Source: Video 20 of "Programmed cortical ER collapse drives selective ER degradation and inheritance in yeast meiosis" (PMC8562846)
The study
The authors film living diploid budding yeast (Saccharomyces cerevisiae, SK1 strain) going through meiosis and spore formation in sporulation medium, and test what controls the shape, position and fate of the ER.

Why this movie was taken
It is the vehicle control for an experiment on the actin cytoskeleton. Cells were treated with DMSO at 4.5 h in meiosis; the matching movie (Video 21) shows a cell given 200 µM Latrunculin A, which prevents actin polymerization. GFP-HDEL (green) marks the ER lumen; Htb1-mCherry (magenta), a tagged histone, marks chromatin. Single panel, one featured cell, wide-field epifluorescence at 30°C in a glass-bottom plate. One frame every 10 min for 12 h; the printed clock runs from 00:00 to 12:00 (hr:min). How clock zero relates to the time of DMSO addition is not stated. Scale bar 2 µm.

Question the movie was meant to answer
With only vehicle added, how do the distribution of the ER and the appearance of the chromatin change over time during meiosis, and when do any changes in one occur relative to the other?

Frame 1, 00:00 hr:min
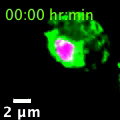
This diploid yeast cell is in meiosis, which in budding yeast runs as two chromosome segregations inside a nuclear envelope that never fully breaks down, after which new membranes enclose the four haploid nuclei as spores. Its ER is one continuous lumen, including the nuclear envelope around the chromatin and the cortical ER, which in vegetative cells is pinned beneath the plasma membrane by tether proteins such as the tricalbins, Ist2 and Scs2/22. GFP-HDEL, retained in the lumen, reports where this network lies; Htb1-mCherry reports chromatin. The experiment asks whether ER rearrangement during meiosis needs actin filaments. This cell received only DMSO, so it gives the normal course and timing against which the Latrunculin A cell is judged.

The cell has not yet segregated its chromosomes: Htb1 fills a single compact mass about 2 µm across, set to one side of the cell, which fits a stage before anaphase I, probably prophase I. The ER is unevenly spread. Lumenal signal is strongest around and beside the nucleus, where saturation hides the boundary between nuclear envelope and neighbouring ER, while separate patches along the opposite periphery are probably cortical ER still at the plasma membrane. The dim interior between them is probably vacuole.

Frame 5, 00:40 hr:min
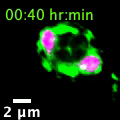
The cell carries out its first meiotic division: the single Htb1 mass changes shape, becomes two-lobed by 00:30, and by 00:40 lies as two masses about 5 µm apart at opposite ends of the cell. One mass becoming two identifies this as anaphase I, probably driven by spindle elongation inside the intact nuclear envelope. Such prompt segregation makes metaphase I or its approach as plausible as my earlier guess of prophase I at clock zero.

The ER reorganizes before the chromatin separates. By 00:20 lumenal signal has gathered into thick peripheral bands while the interior network fades, and these persist through division. The cell is probably bundling cortical ER into cables or sheets rather than losing it, since strong signal remains along the edge between the two chromatin masses. Some perinuclear redistribution also reflects the envelope stretching. Cortical ER has therefore not wholly detached at meiosis I. Saturation and a single focal plane prevent measuring ER amount.

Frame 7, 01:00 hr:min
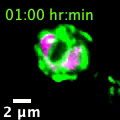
The cell appears to have finished anaphase I and entered the interval before, or the very start of, meiosis II. By 00:50 one Htb1 mass has stretched along the cell edge toward its partner, and by 01:00 the two lie only about 3 µm apart, with a faint Htb1-positive tail between them. This probably reflects anaphase I spindle disassembly: in yeast both chromosome sets share one nuclear envelope until after meiosis II, so a stretched nucleus can recoil and its chromatin spread back into the bridge. Cell rolling could also shorten the apparent distance, and early anaphase II could explain the stretching, but four masses are not resolved.

The ER stays at the periphery as thick, separate pieces, so cortical detachment is not evident. By 01:00 more lumenal signal reaches inward beside the nuclei, and the dim, probably vacuolar interior narrows. The ER may be moving inward, but rotation or a focus change is equally possible.

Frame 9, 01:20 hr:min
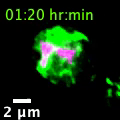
The cell now appears to be entering anaphase II, and its ER is leaving part of the cortex as the chromatin elongates. By 01:10 the Htb1 tail between the two masses has thickened into a lobe joined to one mass by a narrow neck, and by 01:20 both masses are drawn out and still linked, as expected if two spindles are starting to elongate inside one shared nuclear envelope. Four separate masses are not yet resolved. Because the tail has run between the two sets since 00:50, it may be chromatin left in the anaphase I bridge or the start of meiosis II stretching; 01:20 is the first time both sets are clearly stretched.

The ER changes abruptly between 01:10 and 01:20: the thick peripheral arc beside one chromatin mass disappears, leaving only faint fragments along about a third of the cell edge, while lumenal signal merges into a large mass against the nuclei. This suggests ER–plasma membrane tethers are being released or removed and the ER is collapsing inward, rather than being degraded. Rotation or focus could contribute, but seem less able to explain both changes together.

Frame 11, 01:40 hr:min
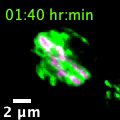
The cell is now well into anaphase II, with its chromatin drawn out almost across the whole cell, as expected for two meiosis II spindles elongating inside one shared nuclear envelope. At 01:30 the two Htb1 masses still have bulky bodies with thin extensions and together span about 4.5 µm; by 01:40 they form a fork about 7 µm from end to end, with two streaks that overlap in one dense end and run roughly parallel to two separate ends opposite, with weaker Htb1 between. This supports the earlier anaphase II reading, although four separate nuclei are not yet resolved; the intervening signal could be trailing chromatin or histone in the stretched nucleus.

The ER stays concentrated around this elongating nucleus, so its collapse, first clear at 01:20, is not a transient effect of focus. Detachment is extensive but incomplete: a thin peripheral strand, probably cortical ER, remains on one side, with fragments opposite. Its loss from the cortex therefore overlaps with meiosis II chromatin stretching rather than following segregation. Prospore membranes are probably growing around the spindle poles, but they are unlabelled.

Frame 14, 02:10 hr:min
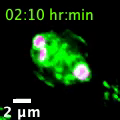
The cell is finishing meiosis II: chromatin has left the bridges and gathered at the poles. The Htb1 trails thin at 01:50. By 02:00 they have broken in the middle, leaving short tails at one end of the cell and, beside the other, a ring about 2 µm across that encloses strong lumenal signal, probably nuclear contents still stretched around a pocket of ER. By 02:10 the trails are gone, leaving two compact masses at one end and one larger round mass at the other, probably two haploid sets overlapping in projection. Spindle disassembly and division of the shared nuclear envelope would explain this, although scission cannot be resolved. The lost Htb1 could be trailing chromatin drawn to the poles or nucleoplasmic histone redistributed or degraded.

The collapsed ER now fills much of the space between the nuclei, while thin arcs, probably cortical ER that never detached, remain along both flanks. Its collapse thus preceded final segregation by about 50 min. Some central signal may be nuclear envelope left behind; in other work, yeast meiosis II leaves such a membrane-bound remnant outside the spores (PMC6711709). Prospore membranes, unlabelled here, will probably determine how much ER each spore inherits.

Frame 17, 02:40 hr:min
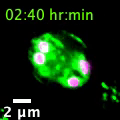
The cell has completed meiosis II and now holds four haploid nuclei, and its collapsed ER is redistributing toward them. The large Htb1 mass becomes two-lobed at 02:20 and resolves into two nuclei by 02:30, supporting the earlier reading of overlapping sets. By 02:40 each of the four Htb1 masses is compact and about 1–1.5 µm across, with a pair at each end of the cell.

The ER that filled the middle at 02:10 thins to a weak haze with a few small puncta, while strong lumenal signal lies around and between the nuclei of each pair. ER is probably being gathered into the forming spores as unlabelled prospore membranes grow and close around the nuclei; rotation could contribute to the central clearing. The cortical arc on one flank persists, while the opposite one weakens, perhaps through focus. ER that stays at the plasma membrane would be excluded from spores; in other work, such excluded material is destroyed when the mother cell's vacuole lyses, which is not seen here yet.

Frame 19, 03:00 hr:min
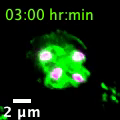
The four haploid nuclei and their ER abruptly rearrange into a compact cluster, probably as prospore membranes close and the new spores round up. At 02:50 the ER is still split between two nuclear pairs at opposite ends, with only fragments in the middle, which supports its earlier partitioning. By 03:00 the pairs have come together: the four Htb1 masses sit about 2.5–3.5 µm from their neighbours, embedded in strong lumenal signal, and one side of the mother cell is left nearly empty. The cortical arc on one flank stays in place, so whole-cell rolling is an unlikely cause. Spore boundaries are unlabelled and unresolved.

A diffuse GFP-HDEL haze now occupies the vacated side, while the surviving arc dims and the opposite one breaks up or leaves focus. Ruptured ER outside the spores, perhaps from beginning vacuolar lysis, could explain this, but so could out-of-focus ER. Lysis might also have let the spores shift together.

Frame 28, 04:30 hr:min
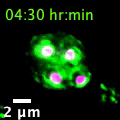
The four spores are probably now individualizing, each sorting its inherited ER into its own compartment. Lumenal signal that formed one mass at 03:00 splits by 03:20 into domains around the four nuclei, whose Htb1 masses become rounder. This fits prospore membrane closure, though the membranes are unlabelled.

The ER then spreads within the spores, unevenly among them. Around one nucleus it forms a shell by about 03:40–04:00, separated from the chromatin by a dark gap; a sibling later shows a similar but less complete crescent. The shell is probably new cortical ER beneath the spore plasma membrane, with cytoplasm or vacuole in the gap. Bright ER between the spores thins gradually and may be moving into them or be excluded remnant. Bleaching is an unlikely cause, because ER in the neighbouring cell holds its brightness; focus could contribute.

Mother-cell cortical ER survives as an arc through 04:20. It is fainter and broken at 04:30, but one frame cannot separate loss from a change of focus. Its persistence, with discrete fragments where I saw haze, weakens my suggestion that vacuolar lysis had begun at 03:00.

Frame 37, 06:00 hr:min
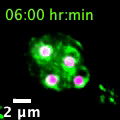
The four spores are probably maturing, each reorganizing its own ER around a settled nucleus. Htb1 stays in four compact, round masses while the ER keeps changing, so most of this late remodelling is not tied to chromosome movement. Two neighbouring spores best show the shell pattern: around 04:40–05:40 lumenal signal borders a dark space beside each nucleus. By 06:00 one space has shifted; the other is obscured as its nucleus begins to move outward, about 0.4 µm farther from its neighbour since 05:40. A space that excludes GFP-HDEL and moves within the spore is probably a vacuole; in other work, spores form new vacuoles rather than inheriting the mother's. A third nucleus moves inward by about 0.4 µm between 05:00 and 05:20 and a little more by 06:00, when a curved ER cap is clear beside it.

ER between the spores is no brighter or sharply cleared, so nothing marks vacuolar lysis; any slow dimming is hard to read because the neighbouring cell's ER fades too, probably by bleaching. The mother-cell cortical arc is distinct again from 04:40, and a short piece still lies outside the spores at 06:00.

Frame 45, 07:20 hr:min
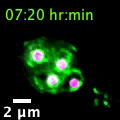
The spores keep remodelling their inherited ER, and one rearranges its contents and then reverses within 10 min. This is one of the two neighbouring spores that bordered a dark space earlier. Its nucleus continues outward, reaching 3.6 µm from its neighbour's nucleus at 06:50, about 1 µm farther than at 05:40, and around 06:20–06:30 a dark space lies on its inner side. By 07:00 the nucleus has moved back about 1 µm toward the middle of the group while its siblings' nuclei barely move relative to one another, and a dark space bounded by an outer ER crescent opens where it had been. The nucleus and a vacuole may be exchanging places, or the whole spore may have turned within the mother cell; without vacuole or membrane markers these cannot be separated.

The spore with the most distinct shell keeps a dark space around much of its nucleus, and the third spore's ER cap thins into a curved rim. The fourth spore shows only peripheral fragments. Htb1 remains compact throughout. The mother-cell cortical arc shortens and dims slightly but survives at 07:20, still with no abrupt clearing to indicate vacuolar lysis.

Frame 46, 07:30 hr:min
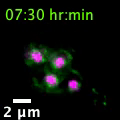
The four spores probably keep their ER largely in place, even though total GFP-HDEL signal falls by about 70% within 10 min. Dim perinuclear rims and pieces of the outer crescents remain where they were at 07:20, and the four Htb1 masses stay compact and only slightly dimmer, moving no more than about 0.4 µm. Wholesale collapse or destruction of spore ER is therefore unlikely.

The mother-cell cortical arc fades to a trace. Vacuolar lysis could do this: in other work it releases proteases and acid that destroy material left outside the spores, and acid quenches GFP far more than mCherry. But ER inside the spores dims too, and the fragments apart from the spore group, probably in a neighbouring cell, dim by a similar factor. A drop in GFP excitation or detection explains this shared loss better, while defocus alone should have weakened Htb1 much more. Lysis remains unproven; recovery of the signal would argue for an imaging cause, lasting loss of the arc alone for lysis.

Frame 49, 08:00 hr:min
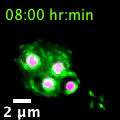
The spores' ER was intact all along: GFP-HDEL signal returns throughout the group by 07:40, within one frame, as does the signal in the probable neighbouring cell. Recovery this fast, in the same places, argues that the 07:30 drop was an imaging lapse rather than ER loss or lysis-driven acid quenching. A faint piece of ER outside the spore crescents also reappears and lasts to 08:00, so some mother-cell cortical ER probably survives.

The restored signal shows each spore's inherited ER as a strong perinuclear layer, most likely including the nuclear envelope, plus thinner peripheral pieces. One spore has a nearly closed shell with its nucleus against one side of a large dark space. Its neighbour keeps a smaller, round dark space between nucleus and outer crescent, probably a vacuole in each. The four compact Htb1 masses hold nearly the same arrangement, so maturation now proceeds with little nuclear movement.

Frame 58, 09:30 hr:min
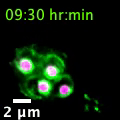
The four spores keep maturing slowly, and their ER layouts converge further while their nuclei stay put. Allowing for the drift the whole group shares with the neighbouring cell, the compact Htb1 masses shift by only about 0.2 µm relative to one another.

In one spore, an outer ER arc bounds a darker space beside the nucleus from 08:40 onward. The last spore to organize, which earlier showed only peripheral fragments, develops a similar but less complete pattern: diffuse lumenal signal beside its nucleus gives way to a dim rim and a darker centre by 09:20–09:30. Both spaces are probably growing vacuoles that press ER toward the nucleus and the spore edge, though focus could sharpen these outlines and no vacuole marker is present. The spore with the most complete shell keeps its large dark space. Its ER rim dims, but so does ER in the neighbouring cell, so bleaching may account for this rather than loss of ER.

The ER piece outside the spores, probably mother-cell remnant, survives at 09:30, so there is still no sign that vacuolar lysis has cleared it.

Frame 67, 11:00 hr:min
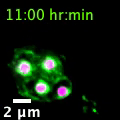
One spore abruptly rearranges while its siblings keep their layouts. Between 09:40 and 10:00 its nucleus moves about 0.8 µm away from the middle of the group, toward its outer ER crescent, and it stays displaced, with small back-and-forth shifts, to 11:00. Allowing for shared drift, the other three Htb1 masses shift only slightly. The darker gap under the crescent closes, the crescent dims and breaks up, and by 11:00 a dim lumenal meshwork occupies the side the nucleus left. This is the spore whose nucleus drifted inward around 05:00–06:00, not the sibling that shifted around 07:00, so such rearrangement happens in at least two of the four. The reversal also weakens my picture of vacuole growth steadily pressing ER outward. The spore may have turned, or its nucleus and vacuole may have exchanged places; no spore-boundary or vacuole marker distinguishes these.

Two neighbouring spores retain their dark, probably vacuolar, spaces, and the last spore to organize now shows a clearer outer ER arc over a dark gap. Chromatin stays compact throughout. The ER fragment outside the spores persists faintly, so clearance of mother-cell remnants is still not evident.

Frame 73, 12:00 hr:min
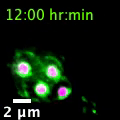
The four spores hold their compact nuclei, but one again rearranges its contents, so maturation still includes reversible movement. Allowing for shared drift, the nucleus that moved outward near 10:00 returns about 0.8 µm, some two-thirds of it by 11:30 and the rest by 12:00, while its siblings barely move. As it leaves, the outer ER crescent reappears by 11:30 over a dimmer gap, and perinuclear ER travels with the chromatin. Repeated back-and-forth argues against steady vacuole growth as the driver; the nucleus probably shifts within the spore, or the spore turns. Two siblings keep their dark, probably vacuolar, spaces.

A faint ER piece outside the spores remains, and the neighbouring cell's ER fades as well, so this movie never shows decisive vacuolar clearance. Its clearest sequence under DMSO is peripheral ER thickening before anaphase I, extensive but incomplete cortical detachment as meiosis II chromatin elongates, then ER partitioning around four haploid nuclei and remodelling within spores long after segregation. Whether actin is needed rests on the Latrunculin A comparison.

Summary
This yeast cell remodels one continuous ER while carrying out two chromosome segregations, probably inside a shared nuclear envelope, then divides that ER among four haploid nuclei. At 00:00 it has a single Htb1 mass, strong perinuclear ER and patches at the cortex. By 00:20 the peripheral ER gathers into thick bands, and anaphase I follows (00:30–00:40). Between 01:10 and 01:20, as both chromatin sets first clearly stretch for meiosis II, thick ER disappears from about a third of the cell edge and collects around the elongating nucleus, probably through loss of plasma membrane contacts; a thin cortical strand remains at 01:40, when the chromatin spans about 7 µm. Chromatin gathers at the poles by 02:10, and four nuclei are resolved by 02:30. By 02:40 ER surrounds each nuclear pair, probably enclosed by unlabelled prospore membranes. The nuclei cluster at 03:00. Until 12:00 the presumptive spores build perinuclear layers and peripheral shells around dark, probably vacuolar, spaces. The 07:30 dimming was an imaging lapse, reversed by 07:40; slow late dimming is shared with a neighbouring cell and is probably at least partly bleaching.

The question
The movie answers this clearly for the main sequence and partly for exact timing. Peripheral ER thickens (00:20) before chromatin divides at anaphase I (00:30–00:40). Extensive but incomplete cortical detachment appears between 01:10 and 01:20, at about the onset of meiosis II chromatin stretching and about 50 min before compact masses form at 02:10. ER gathers around the resolved nuclei by 02:40, then remodels to 12:00 while chromatin stays compact. Ten-minute sampling, saturation and possible cell rotation leave the order of anaphase II onset and ER detachment uncertain, as does an Htb1 tail between the two sets at 00:50–01:10 that could belong to either division. One control cell cannot establish causation, typical timing or any role for actin; that needs Video 21 and more cells.

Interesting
1. Some peripheral ER resists detachment: a thin strand remains at 01:40, and a faint piece outside the spores lasts to 12:00. Certain contacts may escape release, and vacuolar clearance may be late or fail. I am confident of persistence, less of identity. Film plasma membrane, tether and vacuole markers together.

2. Four nuclei move from two distant pairs into a cluster within 10 min (02:50–03:00). Prospore membrane closure and spore rounding could pull them together. The move is clear; the cause is a guess. Image a prospore membrane marker every minute, and test mutants that delay closure.

3. Nuclei shift reversibly inside at least two spores while their siblings stay nearly still. One moves outward about 1 µm between 05:40 and 06:50 and returns by 07:00; another moves outward about 0.8 µm near 10:00 and returns by 12:00. The dark space changes side in the first. Each spore may turn, or its nucleus and vacuole may exchange places. I am fairly sure of the movement, not the mechanism. Use three-dimensional imaging with spore-boundary and vacuole markers.

